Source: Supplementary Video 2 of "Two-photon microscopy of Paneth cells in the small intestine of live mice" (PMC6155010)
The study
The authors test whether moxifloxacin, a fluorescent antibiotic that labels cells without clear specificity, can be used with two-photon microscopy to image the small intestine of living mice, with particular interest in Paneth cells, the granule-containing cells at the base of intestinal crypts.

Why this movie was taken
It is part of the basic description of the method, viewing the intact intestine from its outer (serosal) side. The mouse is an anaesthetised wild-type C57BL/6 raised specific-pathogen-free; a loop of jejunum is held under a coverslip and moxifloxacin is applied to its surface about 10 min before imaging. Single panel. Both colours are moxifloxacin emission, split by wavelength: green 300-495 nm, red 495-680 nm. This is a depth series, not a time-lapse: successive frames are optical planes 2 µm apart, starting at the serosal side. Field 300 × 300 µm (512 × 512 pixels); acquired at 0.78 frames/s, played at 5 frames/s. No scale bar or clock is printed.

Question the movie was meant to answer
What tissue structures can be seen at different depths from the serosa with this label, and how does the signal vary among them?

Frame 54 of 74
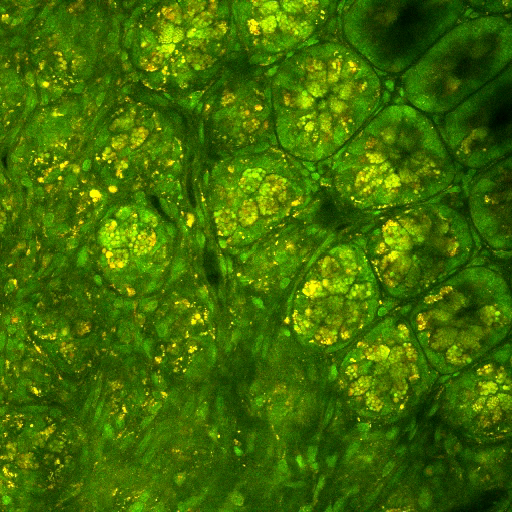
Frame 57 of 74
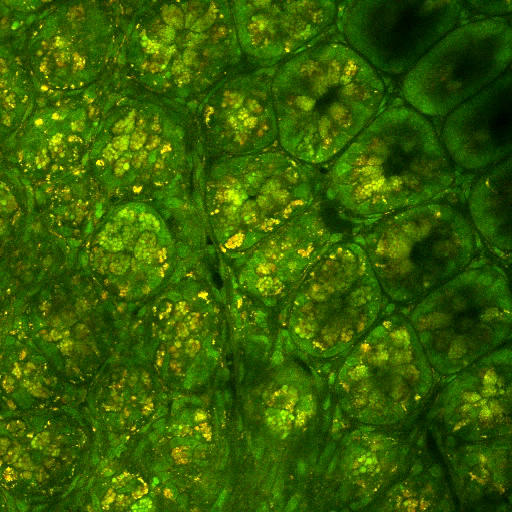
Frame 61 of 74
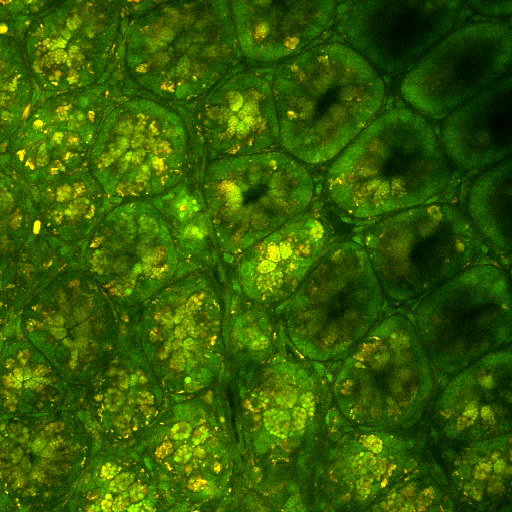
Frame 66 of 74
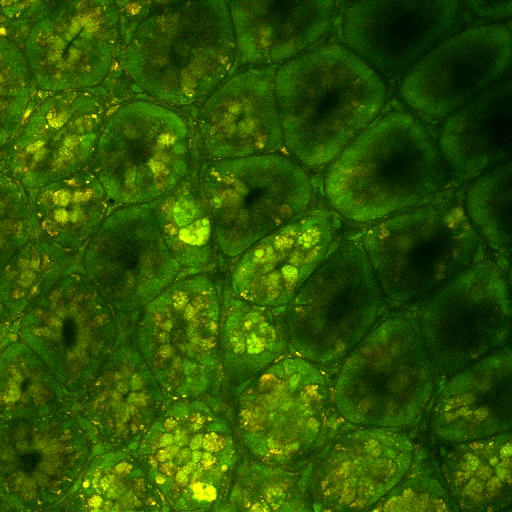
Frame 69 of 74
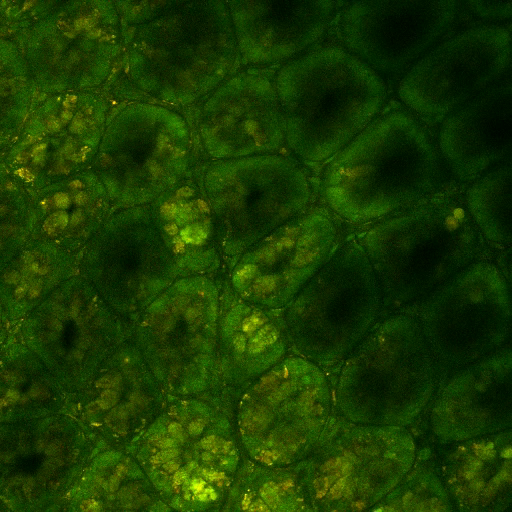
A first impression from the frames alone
Crypt epithelium shows a steep basal-to-luminal loss of moxifloxacin signal around very wide, blurred dark centres. Frames: after the granules pass, each crypt keeps a bright outer rim. The rim fades gradually inward to a dark centre that widens over successive planes and has no sharp edge. The first-opened lumens (frames 55-61) are instead narrow, sharp slits. Established: mouse crypt lumens are usually narrow, and columnar cells should fill most of the profile. Inference: much of the dark centre is probably apical cytoplasm with little visible signal. The cause could be optical shadowing by the granules above, limited drug entry from the serosal side, or apical efflux pumps clearing a fluoroquinolone. Efflux would make the gradient a readout of epithelial drug handling. The whole field also dims late, so the shape of the gradient matters more than its brightness.

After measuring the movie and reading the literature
Moxifloxacin signal fades inward across crypt walls
In nine of nine gut crypts imaged from the outside after a fluorescent antibiotic was put on that outer surface, the visible signal falls smoothly from a bright outer rim to a dim centre, but whether this reflects slow drug entry or imaging limits is untested.

What cannot be decided comes first. To name a cause, the same crypts would need dosing from both sides but viewing from one, a time course, and a cell reporter. An efflux claim would also need an inhibitor. None is in this paper's movies.

What is seen: past the Paneth granules, crypts look like bright rings around dark, soft-edged centres. In nine of nine measured crypts of this one field, signal falls from a rim 3-7 um inside the border to a core at 0.30-0.56 of it, half-falling at 11-23 um. Saturation does not cause it. The claim that the core widens holds in only four of nine, where granules or a slit lumen were still in view near frame 57. The other five are already about 25-33 um wide and stay so. In two of those five the fade becomes shallower with depth. One further crypt, in Video 5, repeats the fade.

Is the core lumen? Perhaps only partly. In one drug-free crypt of another mouse a luminal deposit is 5-7 um wide and the cytoplasm around it is flat. This is a weak version of the reader's own test: different mouse, microscope and power, and low signal.

Why is the inner wall dim? A strong, local granule shadow is unlikely: granules overhead do not predict darker pixels, and an injected 33% shadow is recovered with a narrow cone. With a wide cone it is recovered poorly, and positive correlations in some crypts show an uncorrected confound, so a diffuse shadow stays possible. Blurring by the whole crypt stays possible too (35%): a serosal fleck casts a broad soft shadow in this stack, and the same group reports loss of two-photon contrast in glands at these depths.

Incomplete inward spread of serosally applied drug is my leading explanation, only narrowly (40%). After luminal dosing, one villus wall is bright on the luminal side and dim basally, and the side-on crypt rows sampled show no dark core. But viewing direction changed along with dosing side, so these movies do not separate drug from optics. Efflux is untested (5%).

The source paper shows this stack in Fig 1c but does not plot or discuss the fade. A fall in topical moxifloxacin away from the dosed surface is known in cornea, and two-photon contrast loss in glands is known. Only the radial crypt profile remains new, so interest is low.

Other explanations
(a) Collective optics (scatter and aberration by the whole overlying crypt), about 35%. For: a serosal fleck in this stack casts a wide blurred shadow, core ratio 0.09 at f4, about 0.3 at f18-30, 0.61 at f38. The same group reports 2P loss of gland-cell contrast at 80-120 um ex vivo, recovered by 3P. Against: flat autofluorescence in one drug-free crypt; sharp lumens beside blurred cores in frame 63; shallower fade with depth in F and G. No correction for it was possible.

(b) Shadow specifically from granules, about 5%. Mean partial r of signal with overlying granule load at fixed border distance: -0.10 to +0.04 (f63), 0.00 to +0.42 (f66-71). Some crypts are negative at f63 (to -0.37). Positive values up to 0.72 at f71 mean a brightness confound that could hide a real shadow. Injected 33% shadow gives -0.57/-0.47 (25 deg cone) but only -0.19/-0.10 (45 deg, near the full cone of a water objective); 18% is missed at 45 deg. So only a strong localised shadow is unlikely.

(c) Intrinsic polarity (bright basal nuclear zone, dim apical cytoplasm or mucus), about 12%. Against: near-flat walls in Video 3; not tested directly.

(d) Apical efflux, about 5%. No inhibitor, mutant or time course; untested.

(e) Truly wide lumens, about 3%. Cores of 23-35 um against a 5-7 um-wide luminal spot in one crypt of another mouse; the spot marks content, not the apical membrane.

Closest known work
Nearest: PMC6010410 (opened), same group, moxifloxacin 2P versus 3P of mouse small intestine from the serosa. Same: 2P contrast in gland epithelium is lost at 80-120 um. Differs: it measures membrane contrast and CV, not a radial profile. I read its text, not its figure images, so a dark core could be visible there. PMC4853790 (opened): topical moxifloxacin in mouse cornea declines with depth from the dosed surface, to about 57% in the epithelium below it. Same: source-side decline. Differs: tissue and scale. What is left as new is only the measured radial profile of the crypt wall (9 crypts), without a cause. Seen as abstracts only: PMC8241135, PMC6968775, PMC13516782, PMC6820527.

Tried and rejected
Strong localised granule shadow: regression with injected control; weak or wide-cone shadow not rejected. Dark-core versus granule and outline centroids: nearly coincide in most crypts, so uninformative. Saturation: rejected. Whole-field dimming: cannot by itself make an in-plane radial gradient, but display offset limits late ratios. Serosal fleck: after f38 the minimum jumps to another place, so only f4-38 were used. Red/green comparison: not interpretable. General widening with depth: rejected, 4 of 9.

